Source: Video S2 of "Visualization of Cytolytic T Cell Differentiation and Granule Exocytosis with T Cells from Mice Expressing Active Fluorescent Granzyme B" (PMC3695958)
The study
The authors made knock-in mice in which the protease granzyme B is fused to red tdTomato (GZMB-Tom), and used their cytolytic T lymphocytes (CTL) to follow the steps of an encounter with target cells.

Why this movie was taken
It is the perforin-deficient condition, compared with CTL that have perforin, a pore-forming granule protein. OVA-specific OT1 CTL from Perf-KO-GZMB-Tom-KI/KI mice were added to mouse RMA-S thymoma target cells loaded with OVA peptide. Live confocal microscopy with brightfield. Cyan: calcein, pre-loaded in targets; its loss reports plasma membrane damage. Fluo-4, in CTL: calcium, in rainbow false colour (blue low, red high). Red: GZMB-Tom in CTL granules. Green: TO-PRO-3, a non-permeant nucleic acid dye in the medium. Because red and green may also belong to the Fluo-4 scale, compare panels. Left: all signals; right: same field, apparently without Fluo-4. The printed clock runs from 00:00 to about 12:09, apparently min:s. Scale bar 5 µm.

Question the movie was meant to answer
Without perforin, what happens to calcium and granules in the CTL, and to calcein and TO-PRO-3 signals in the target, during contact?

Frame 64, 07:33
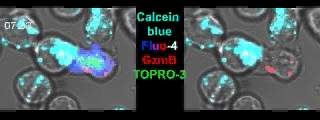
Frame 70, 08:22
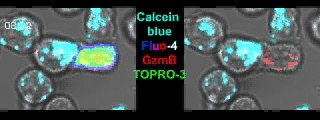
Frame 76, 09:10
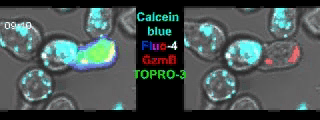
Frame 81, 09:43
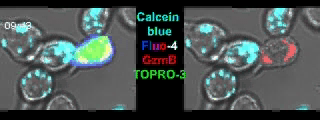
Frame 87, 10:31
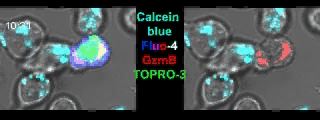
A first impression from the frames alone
Granules approach the synapse in calcium troughs and retreat as calcium rises. Seen: the target-side granule group is dominant or clearest when Fluo-4 sags (07:33-07:49, 10:15, 11:36-12:09). Granules lie mostly at the far end, or return there, when Fluo-4 is high or recovering (05:07-05:40, 08:22-09:43, 10:31). The notes call calcium and granule position uncoupled, but the sequence may be anti-phase. Established: granule transport and synapse organisation depend on receptor signalling and calcium. Inference: high calcium may arrest or loosen minus-end transport, and each fall may let a new batch advance. There are only about three cycles. The condensed group at 11:04, with Fluo-4 still mid-scale, and the uninformative trough at 06:12 weaken the idea. A focus shift could change both signals together.

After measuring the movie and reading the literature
Granule shuttling with calcium is not established
In one perforin-lacking killer T cell the share of toxic granules on the target side tended to fall as calcium rose, but only one of three usable calcium dips shows it clearly, the near granules did not move away from the target, and later published pictures of what appears to be the same cell do not follow the pattern.

The first reader suggested that, in a perforin-deficient killer T cell on its target, granzyme granules advance when calcium dips and retreat as it rises. The tests that could settle this (3D tracking, many cells, imposed calcium changes) cannot be run here. The evidence is one cell in one plane, with 20 time points.

Part of the pattern is seen. The fraction of granule pixels in the target-facing half runs opposite to Fluo-4 (rho -0.54) under every setting tried. Stepwise changes agree (-0.56), as do the later half of the contact (fraction -0.77, near pixels -0.83) and mean granule distance to the target (+0.55). These results count against a pure coincidence. But both signals drift slowly: equally smooth random series match the raw correlation 12% of the time, or 3% after detrending, and I made many comparisons.

The claimed repetition is weak. One of three usable troughs is clear (07:49, fraction 0.87, falling to 0.27 by 09:10); at 10:15 nothing moves (0.44, 0.41, 0.40); the last trough shifts by under 0.1; at 06:12 no granules are visible.

The claimed retreat is not seen. The nearest cluster lies 3.9 um from the target's calcein in the first trough and 2.7 um at high calcium half a minute later; its distance follows time (-0.64), not calcium (-0.23). What changes is the balance: near pixels fall from 143 to 56 while far pixels rise from 18 to 152. Whether granules crossed the cell or came into view cannot be told. My sharpness measure found no focus effect, but was not validated.

Fig. 7C appears to show this same cell, turned by 90 degrees, and gives four panels after the movie ends. In two, Fluo-4 is mid-scale and a condensed target-side cluster dominates; in two, calcium is low and granules are few and scattered. An anti-phase rule predicts otherwise. This was judged by eye, one spot remains on the target side at 19:71, and release or bleaching may have thinned the granules. In Video S1 (one cell, with perforin) granules cluster while Fluo-4 is saturated, though their centroid stays mid-cell.

The nearest paper opened, PMC8302442, links longer calcium flux with centrosome docking in OT1 CTL; a review tabulates polarisation as intact under ORAI1 inhibition (PMC5826174). The source paper's text reports only calcium rise and polarisation.

I favour slow, incomplete convergence beside an independent calcium signal (about 60%), with focus or rotation next (23%) and real calcium control at about 12%. The mechanism is untested.

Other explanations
1. Calcium controls granule position in this CTL (high calcium arrests or reverses transport): about 12%. For: the correlations listed above; 08:06-09:10 loses 87 near pixels and gains 91 far, with red along the lower edge at 08:22 that could be transfer. Against: 1 of 3 troughs clear; near cluster stays put; Fig. 7C later panels; Video S1 clustering in saturated calcium; review PMC5826174 tabulates polarisation as intact after ORAI1 inhibition. Untested: any perturbation.
2. Focus, slice or cell rotation changing both signals: about 23%. For: red vanishes at 06:12-06:45; the CTL goes out of focus at 03:30; total red in view grows. Against: brightfield sharpness does not track near fraction (rho -0.17, p=0.46), but this proxy was never checked on a known focus shift, so it cannot exclude focus. Methods give 'pinhole 8 uM', possibly a thick slice.
3. Display or mask artefact: under 5%. Red was measured in the panel without Fluo-4; thresholds 25/35/60 agree. Fluo-4 level is read from false colour, not raw intensity.
4. Cell length: Fluo follows length (+0.68) but near fraction does not (-0.14); partial correlation stays -0.61, so length alone fails.

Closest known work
Nearest opened: PMC8302442 (passages), 4D OT1 CTL imaging: initial calcium flux precedes centrosome docking, docked cells have longer flux (mean 207 s vs about 60 s), and granules arrive with the centrosome. Same T-cell system, opposite direction; no phase of granules against calcium fluctuations in the passages read. What would be left as new is that phase relation, which one cell does not establish.
PMC2791175 (one passage): granules and centrosome controlled separately; granules need sustained activation.
PMC5826174 (review, passages): bidirectional granule transport; ORAI1 inhibition spares polarisation, blocks degranulation.
PMC4448150 (passages): granules cluster at the centrosome in 2.5 min, reach the synapse at 6 min.
PMC4399500 (abstract only): NK calcium signalling supports granule polarisation.
PMC3044412, PMC2893988: tried, not readable. No granule-calcium anti-phase found in 10 searches.

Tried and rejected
Thresholds 25/35/60, half-cuts 0.4-0.6, two axes, first vs last duplicate frame; circular shifts, AR(1) surrogates, lags, partial correlations, epoch splits; first differences; distance to calcein; brightfield sharpness as an unvalidated focus proxy. First S1 mask was poor (Fluo halo spills into the target; panel registration 0.54); redone on the saturated area, its red centroid still lies mid-cell (0.57-0.64 of the length until about frame 120, 0 being the target side), which does not support full polarisation, so S1 is used only by eye. Checks gave no result. Fig. 7C could not be measured, only judged by eye. Many correlations were computed and none was corrected for multiple testing.

